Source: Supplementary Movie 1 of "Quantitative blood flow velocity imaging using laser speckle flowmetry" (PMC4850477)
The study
The authors use a microscope combining sidestream dark field (SDF) imaging with laser speckle contrast imaging, and test how the speckle decorrelation time (τc) relates to flow velocity in flow phantoms, chick embryo membrane and human microcirculation.

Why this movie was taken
It lays out the analysis steps for one area of human sublingual microcirculation, recorded earlier with a hand-held probe; no treatment. Top left: SDF video in green light, which red blood cells absorb more than tissue; arrows give labelled flow speeds. Bottom left: speckle contrast K (grey scale, 0 dark to 1 white) from laser images at different camera exposure times; the printed T is exposure time, not a clock. Motion during the exposure lowers K. Bottom right: map of 1/τc, corrected for background decorrelation (black to yellow-white, 0 to 2 per ms). Top right: calculated velocity in selected vessels, the rest masked black (0 to about 3 µm/ms; 1 µm/ms = 1 mm/s). Large arrows show the order of analysis. Scale bars 100 µm. Frame interval not stated.

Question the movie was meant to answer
How do the speckle images change with exposure time, and how do the derived maps compare with the vessels and flow in the SDF video?

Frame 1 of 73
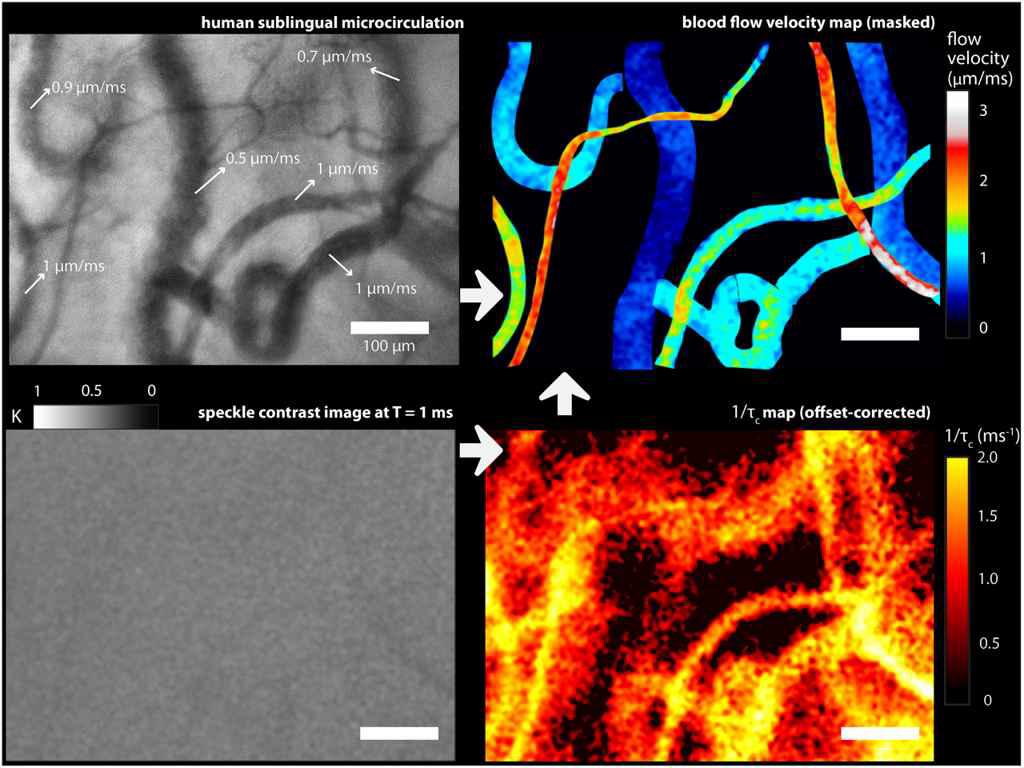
The tissue under the human tongue is fed by a shallow network in which arterioles deliver blood, capillaries exchange gases and nutrients, and venules collect the outflow. Packed red blood cells make these vessels dark in green light because their haemoglobin absorbs it. The network includes a broad, nearly straight vessel, a tight loop, an arch beside it, and slender vessels crossing over or under wider ones.

Labelled flow is 0.5 µm/ms in the broad vessel and about 1 µm/ms in several narrower ones. The derived velocity map agrees in rank and assigns roughly 2 to 3 µm/ms to two slender vessels. Wide and slow suggests venules, narrow and fast suggests arterioles, though one frame cannot prove vessel type.

The experiment asks how long the camera must watch before moving red cells scramble the speckle enough to betray their flow. Mapped rates of 1 to 2 per ms mean that the pattern decorrelates within about 0.5 to 1 ms, before most cells travel their own width, so T = 1 ms already catches some blurring. Yet contrast is nearly uniform at about 0.48; only the fastest channel, crossing the far end of the arch, is faintly lower, by about 5%. Blood is therefore flowing but leaves little spatial signature yet. The 1/τc map shows fast decorrelation along the slender vessels, but also spreading between vessels, probably from scattered light or unresolved capillaries.

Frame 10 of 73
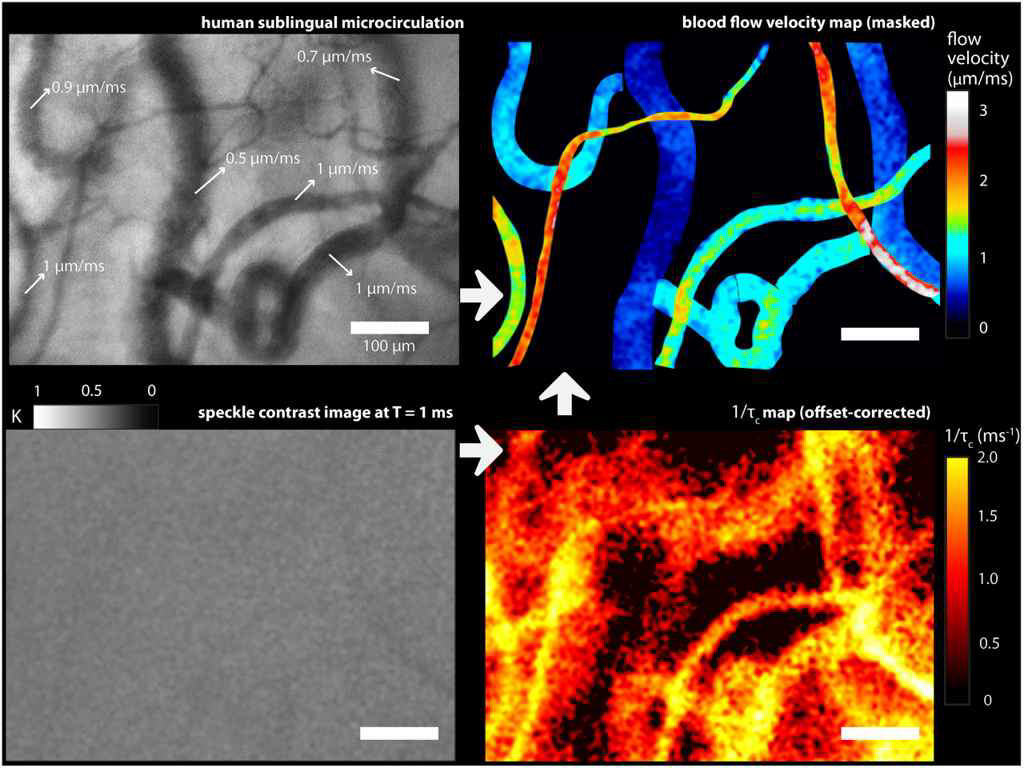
Red cells stream through a network whose layout holds steady, and in the broad vessel their direction can be read. Its mottling, made of cell-rich and cell-poor patches, shifts by about 17 µm per frame past the slender vessel's crossing and on toward the loop. At the labelled 0.5 µm/ms, that step would take about 30 to 35 ms, close to ordinary video rates.

The slender vessel crossing the broad one shows flow differently. A pale stretch lies just past the crossing at frame 3, reaches the fork and its lower branch at frame 4, and is farther down that branch at frame 5. Such a gap is probably plasma without red cells, perhaps behind a white cell, as moving gaps in nailfold capillaries have been read (PMC5871877). Blood therefore runs through this vessel toward the fork, and it acts as a feeder. The gap covers tens of micrometres per frame, far more than cells in the broad vessel, in keeping with its faster mapped flow.

The broad vessel, arch and loop keep their widths, so there is no sign of constriction or rerouting. The 1 ms speckle panel is a single held image and reports nothing new. Agreement between map and labels is only approximate: the vessel labelled 1 µm/ms beside the feeder's lower limb maps nearer 1.5.

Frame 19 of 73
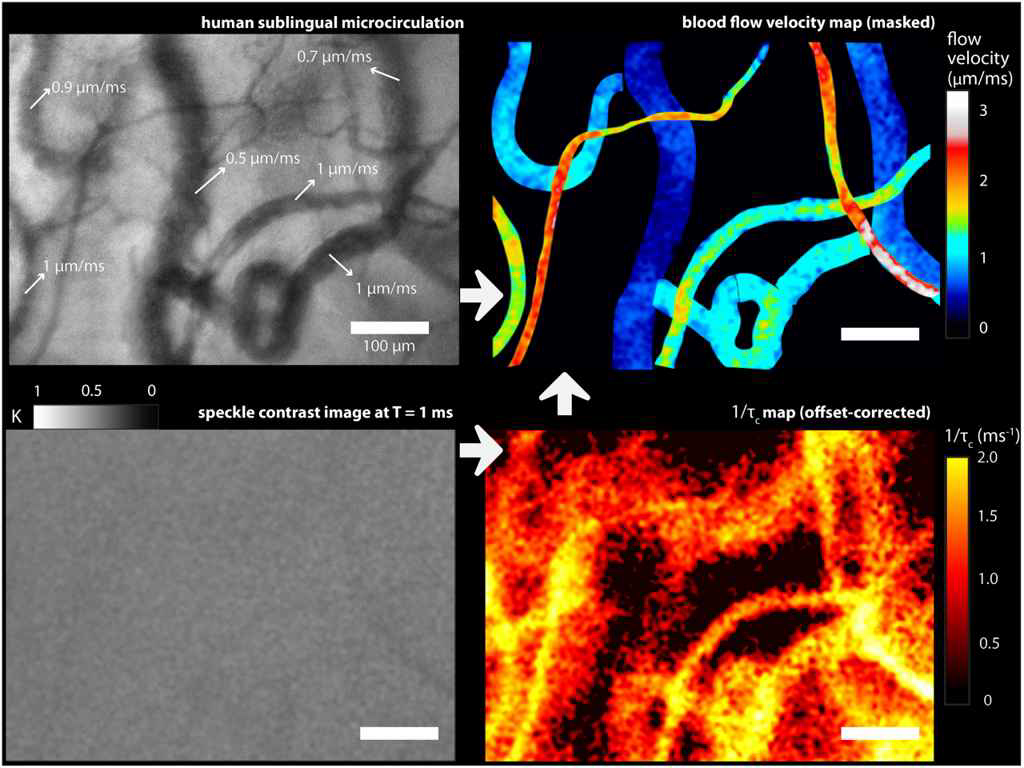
Another cell-poor stretch runs through the feeder and into the bed it supplies. At frame 12 the feeder ends in a pale gap at the fork; at frames 13 and 14 pallor occupies the lower branch, and a separate short gap just before the fork has come and gone. Each segment darkens again within a frame or two, while neighbouring fine channels stay dark. That local, advancing pallor fits plasma gaps; overall sharpness of the fine vessels hardly changes, so defocus does not explain it.

Beyond the fork, mapped velocity falls from about 2 µm/ms to 1 µm/ms or less along the upper branch. Because blood arrives through the feeder, the simplest explanation is that it divides there and moves more slowly in each channel, though depth or scattered light could also lower the estimate.

The wider vessels have readable directions too. Mottling in the 0.7 µm/ms vessel advances about 30 µm per frame toward the far end of the arch, and the 0.9 µm/ms vessel carries blood round its bend toward the feeder at a similar step. Calibres do not visibly change. Exposure is still 1 ms; the speckle panel and both derived maps are fixed images, so their constancy says nothing about steady flow.

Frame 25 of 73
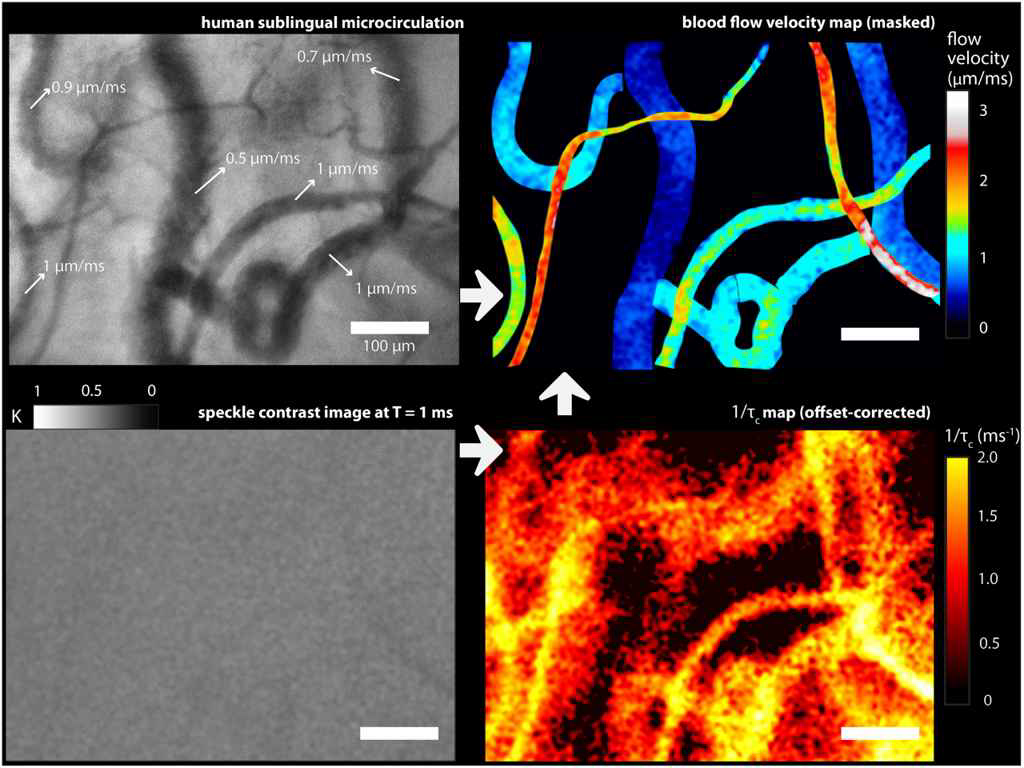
The thinnest vessels carry red cells as uneven trains separated by clear stretches, while the wider vessels stay packed with blood. Two gaps follow each other here. One lies in the feeder just before the fork at frame 20 and in the lower branch at frame 21; the next lies past the crossing at frame 23 and in the lower branch by frames 24 and 25. At frame 25 the far part of that branch therefore looks pale and broken, although the feeder behind it is dark again. A vessel about one cell wide turns pale whenever plasma, or a white cell with few red cells ahead of it, passes. Branch points also share out red cells unequally in model networks (PMC7571285). Because the pallor travels, neither stopped flow nor a focus shift explains it well.

In the broad vessel, arch and loop, many overlapping cells average out such gaps, so the mottling shifts while calibre and course hold. In the broad vessel it still advances toward the loop, now about 14 µm per frame. Exposure is still 1 ms, and the held speckle image still barely separates vessels from tissue.

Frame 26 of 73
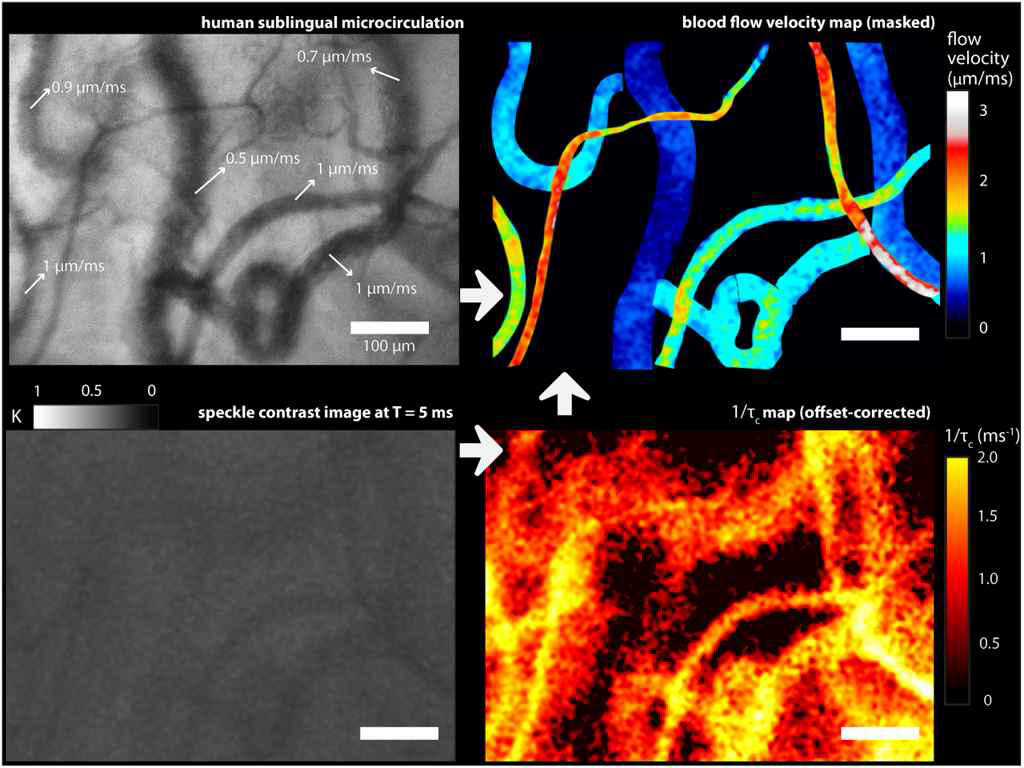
Red cells now have five times longer to scramble the speckle, because the exposure rises from 1 to 5 ms; flow itself need not have changed. Contrast drops from about 0.48 to 0.28, and the arch, the feeder's lower limb and the fastest channel beyond the arch emerge as faint, darker bands. The slow broad vessel remains hard to pick out, as expected if its cells decorrelate light less quickly. Tissue between vessels loses contrast too, probably through scattered light, unresolved capillaries and slight tissue or probe motion, which is why the 1/τc map needs a background correction.

The fall is smaller than the square-root decline that full averaging would give (to about 0.21). Part of the shortfall is expected because 1 ms had not yet averaged much; unmoving scatterers or noise could add to it.

In the SDF view the lower branch beyond the fork is dark again, because the pale stretch has passed on. A different winding channel, nearer the wide 0.7 µm/ms vessel, is now losing part of its dark column. Fine channels thus pale at different moments, which points to uneven red-cell supply rather than one change of focus.

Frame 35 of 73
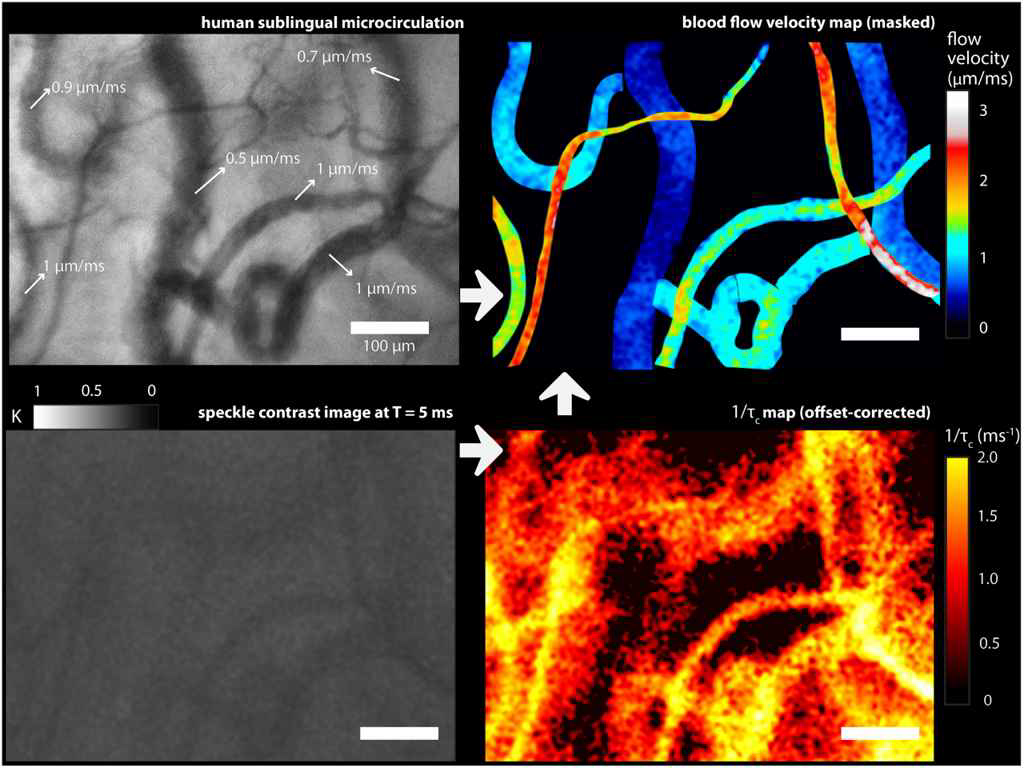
The bed between the feeder's fork and the wide vessel labelled 0.7 µm/ms contains fine, winding channels, probably capillaries or tiny venules that share out blood close to the cells it supplies. One of them stays pale along part of its course through frames 27 and 28, then fills with a dark column again from about frame 30. Meanwhile the fork and its branches remain dark and no pale stretch crosses them. Cells therefore return to one channel while its neighbours are unchanged, which fits a passing cell-poor stretch better than focus or newly opened capillaries. The larger vessels keep their courses and calibres; mottling in the broad vessel still moves toward the loop, about 12 µm per frame, somewhat slower than at the start.

These channels lie within a diffuse band of raised 1/τc, so small-vessel flow probably contributes to some of that signal, though scattered light remains possible. By contrast, the broad 0.5 µm/ms vessel is weak in the map: its typical value is about 0.8 per ms, half that of the faster masked vessels, and about a quarter of it reads below 0.5. Its slow cells change the light pattern little faster than the background being subtracted, so a vessel rich in blood can look almost silent.

Exposure stays at 5 ms and the speckle panel is a held image, adding no new evidence about flow.

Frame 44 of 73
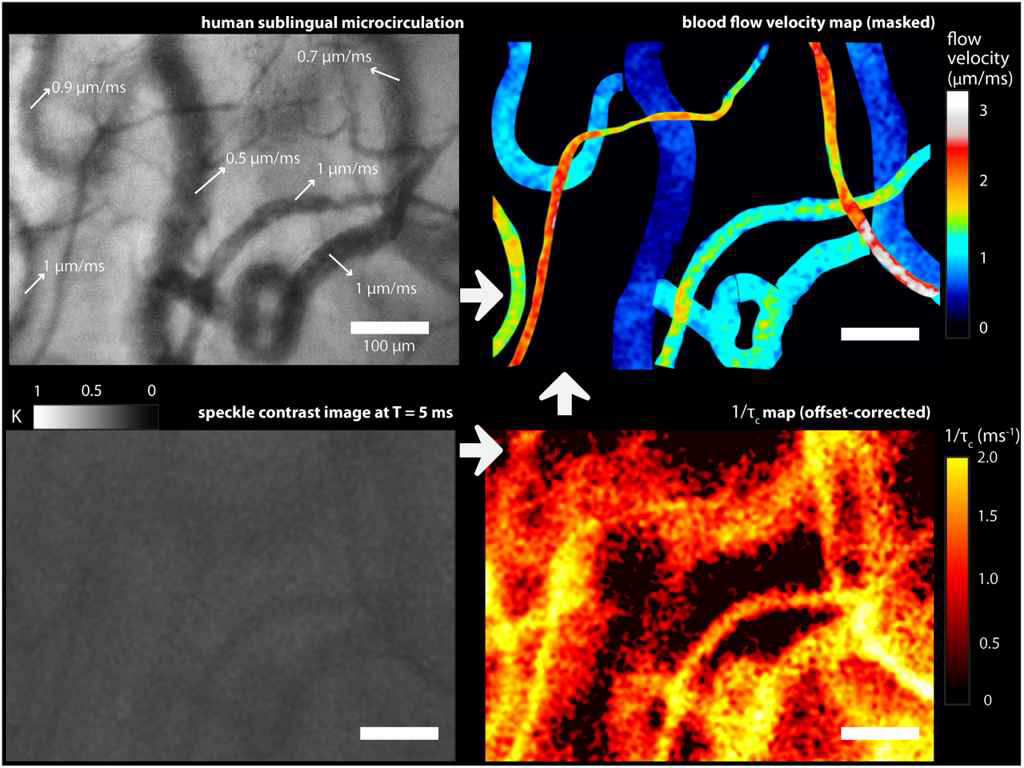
A cell-poor stretch now travels the whole feeder. It appears in the lower limb at frame 39, is at the bend near the 0.9 µm/ms vessel by about frame 41, just before the broad vessel at 42, and at the fork in frame 44, where the junction between feeder and branches briefly vanishes. It covers roughly 75 µm per frame, several times the step of cells in the broad vessel. This agrees with the map's ranking of the feeder as one of the fastest vessels. The fading beyond the feeder at frame 44 is therefore this gap arriving, not loss of focus or stopped flow.

The wider vessel below the arch also shows its direction: its mottling moves about 35 µm per frame from the junction at the arch's far end into the loop. The loop is thus fed from there, and the dark link on its other side probably drains into the broad vessel, although flow in the link itself could not be followed.

The arch's dark column varies in density, with a pale streak along its lower limb for a moment, while its course and width hold; uneven cell packing explains this better than contraction of the wall.

Exposure remains 5 ms with the same held speckle image, so it cannot report these fluctuations.

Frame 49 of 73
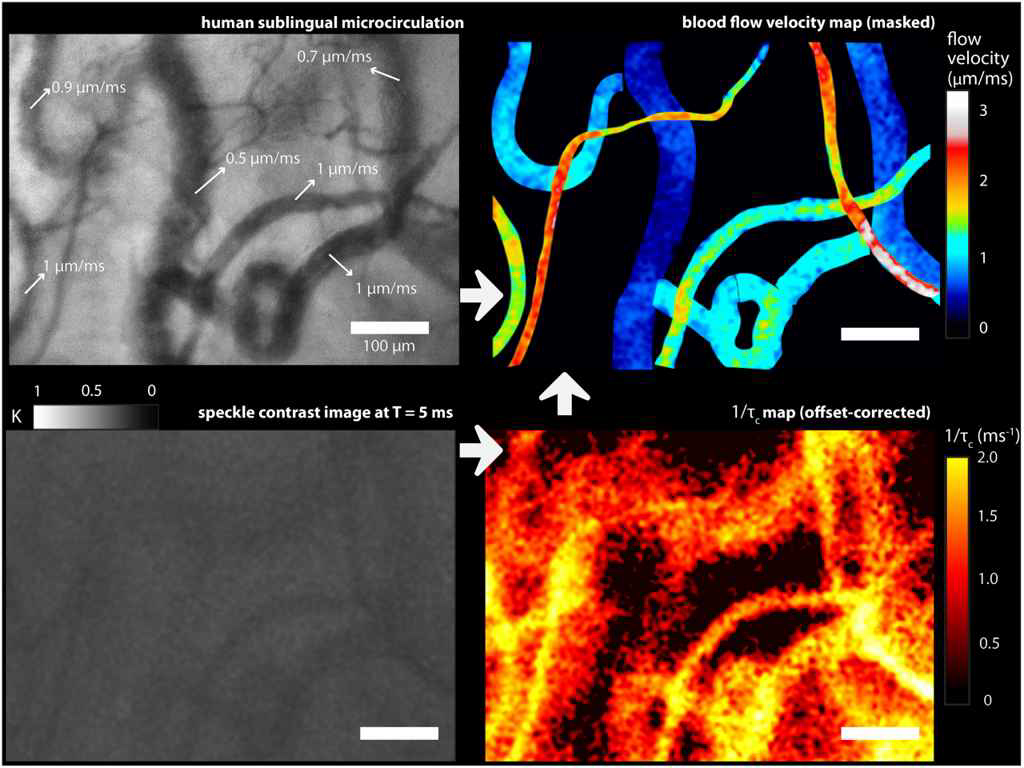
The gap that emptied the fork moves on down the lower branch in frames 45 and 46, and a second one follows it up the feeder. This next pale stretch lies in the lower limb at frame 47, past the bend at 48, and just before the crossing at 49, where the feeder now looks pale on the side toward the 0.9 µm/ms vessel while its far side stays dark. The order in which segments pale shows blood running from the lower limb, across the broad vessel, to the fork. At its mapped speed of about 2 µm/ms such a stretch would cross 100 µm in roughly 50 ms, one or two frames at ordinary video rates.

The winding channel nearer the wide 0.7 µm/ms vessel also pales at frames 45 and 46 and is dark again by 49, so lasting stasis or capillary closure is excluded there.

In the broad vessel the mottling now advances only about 9 µm per frame, roughly half its step at the start, while the 0.7 and 0.9 µm/ms vessels slow little. Its calibre does not visibly change, so a change in driving pressure, perhaps from breathing or probe contact, is likelier than local constriction. Exposure remains 5 ms, and the held speckle image cannot show this slowing.

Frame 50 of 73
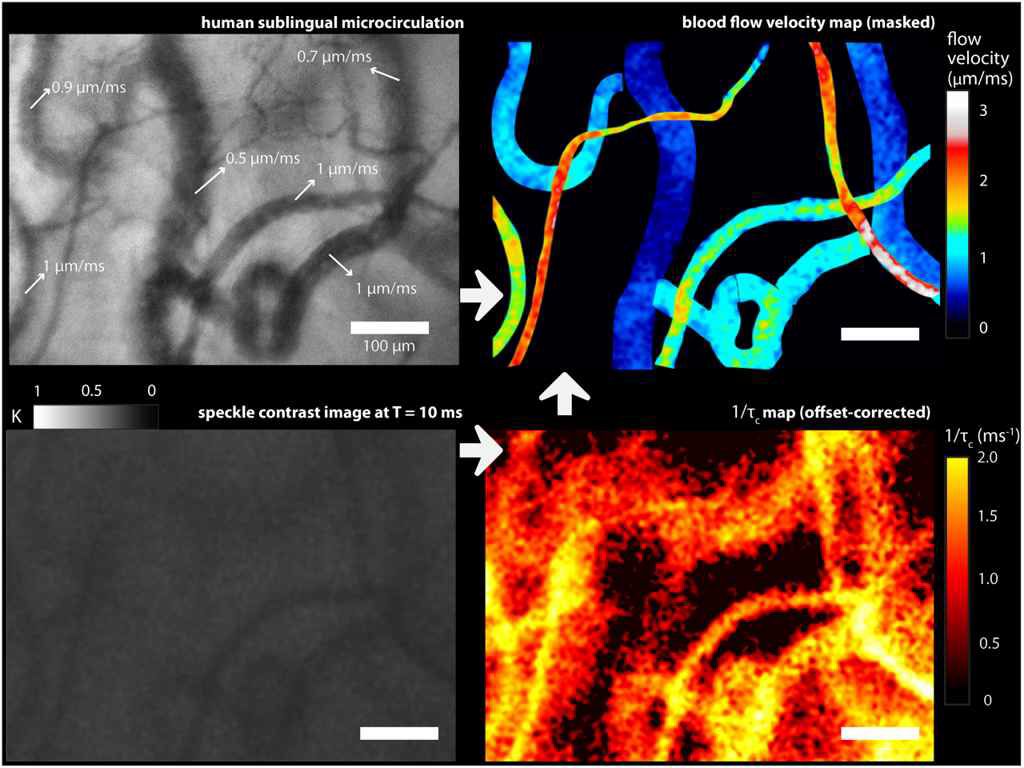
Moving red cells now have twice as long to rearrange the light pattern, as exposure rises from 5 to 10 ms; this need not mean faster flow. Contrast falls from about 0.28 to 0.22, less than the square-root decline (to about 0.20) expected once speckle has decorrelated many times, so unmoving scatterers or noise probably set part of the floor. At mapped rates of 1 to 2 per ms, 10 ms spans some 10 to 20 decorrelation times, and the arch now stands out as a smoother, more continuous band about 9% below tissue. The fastest channel and the feeder's lower limb remain traceable but gain no contrast against tissue over 5 ms. Averaging has little left to remove from the quickest flow while surrounding tissue keeps fading. The slow broad vessel is still hardly separable.

In the SDF view the feeder is dark again up to its crossing with the broad vessel, but the segment beyond the crossing is now almost lost, up to the fork. The pale stretch has therefore moved across in one frame, as a passing cell-poor stretch would; a focus shift would not step along the vessel. The wide vessels keep their calibre and course.

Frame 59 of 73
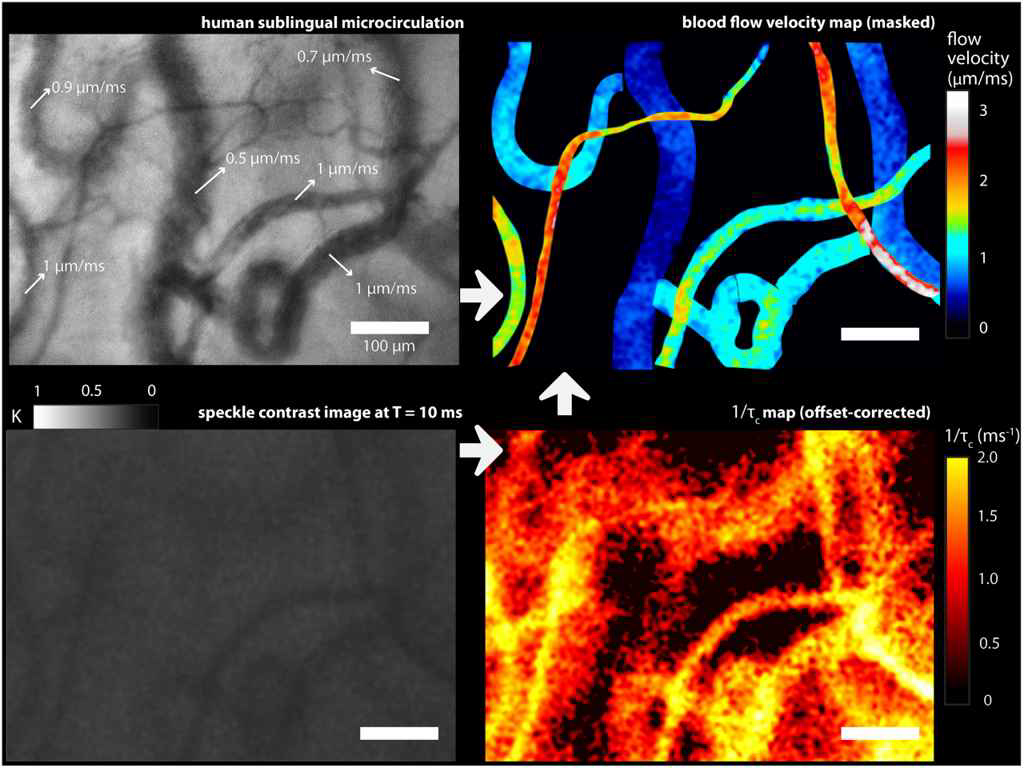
Red cells continue through the arch in uneven clusters, and their direction is clearest now: dark and pale patches shift about 50 µm per frame from the loop side toward the junction at the arch's far end. Its column has become patchy, with pale stretches along its lower limb between darker clumps, while its width holds near 24 µm. Passing cell-rich and plasma-rich stretches explain this better than wall contraction.

The feeder's pale stretch reaches the fork at frame 51 and the lower branch at 52 and 53, after which the feeder forms a nearly continuous dark thread across the broad vessel. Its sharp line over the wider column suggests that it lies nearer the surface. The two branches are not filled alike: dark trains creep along the upper branch, and from about frame 57 much of it turns pale while the lower branch stays mostly dark. Uneven sharing of cells at the fork is a likely reason.

A hair-thin thread, probably a capillary, between the arch and the wider 1 µm/ms vessel is lost in frames 55 to 58 and returns at 59, a brief lack of red cells rather than new recruitment.

Exposure stays at 10 ms with one held speckle image, so these fluctuations have no matching speckle readout.

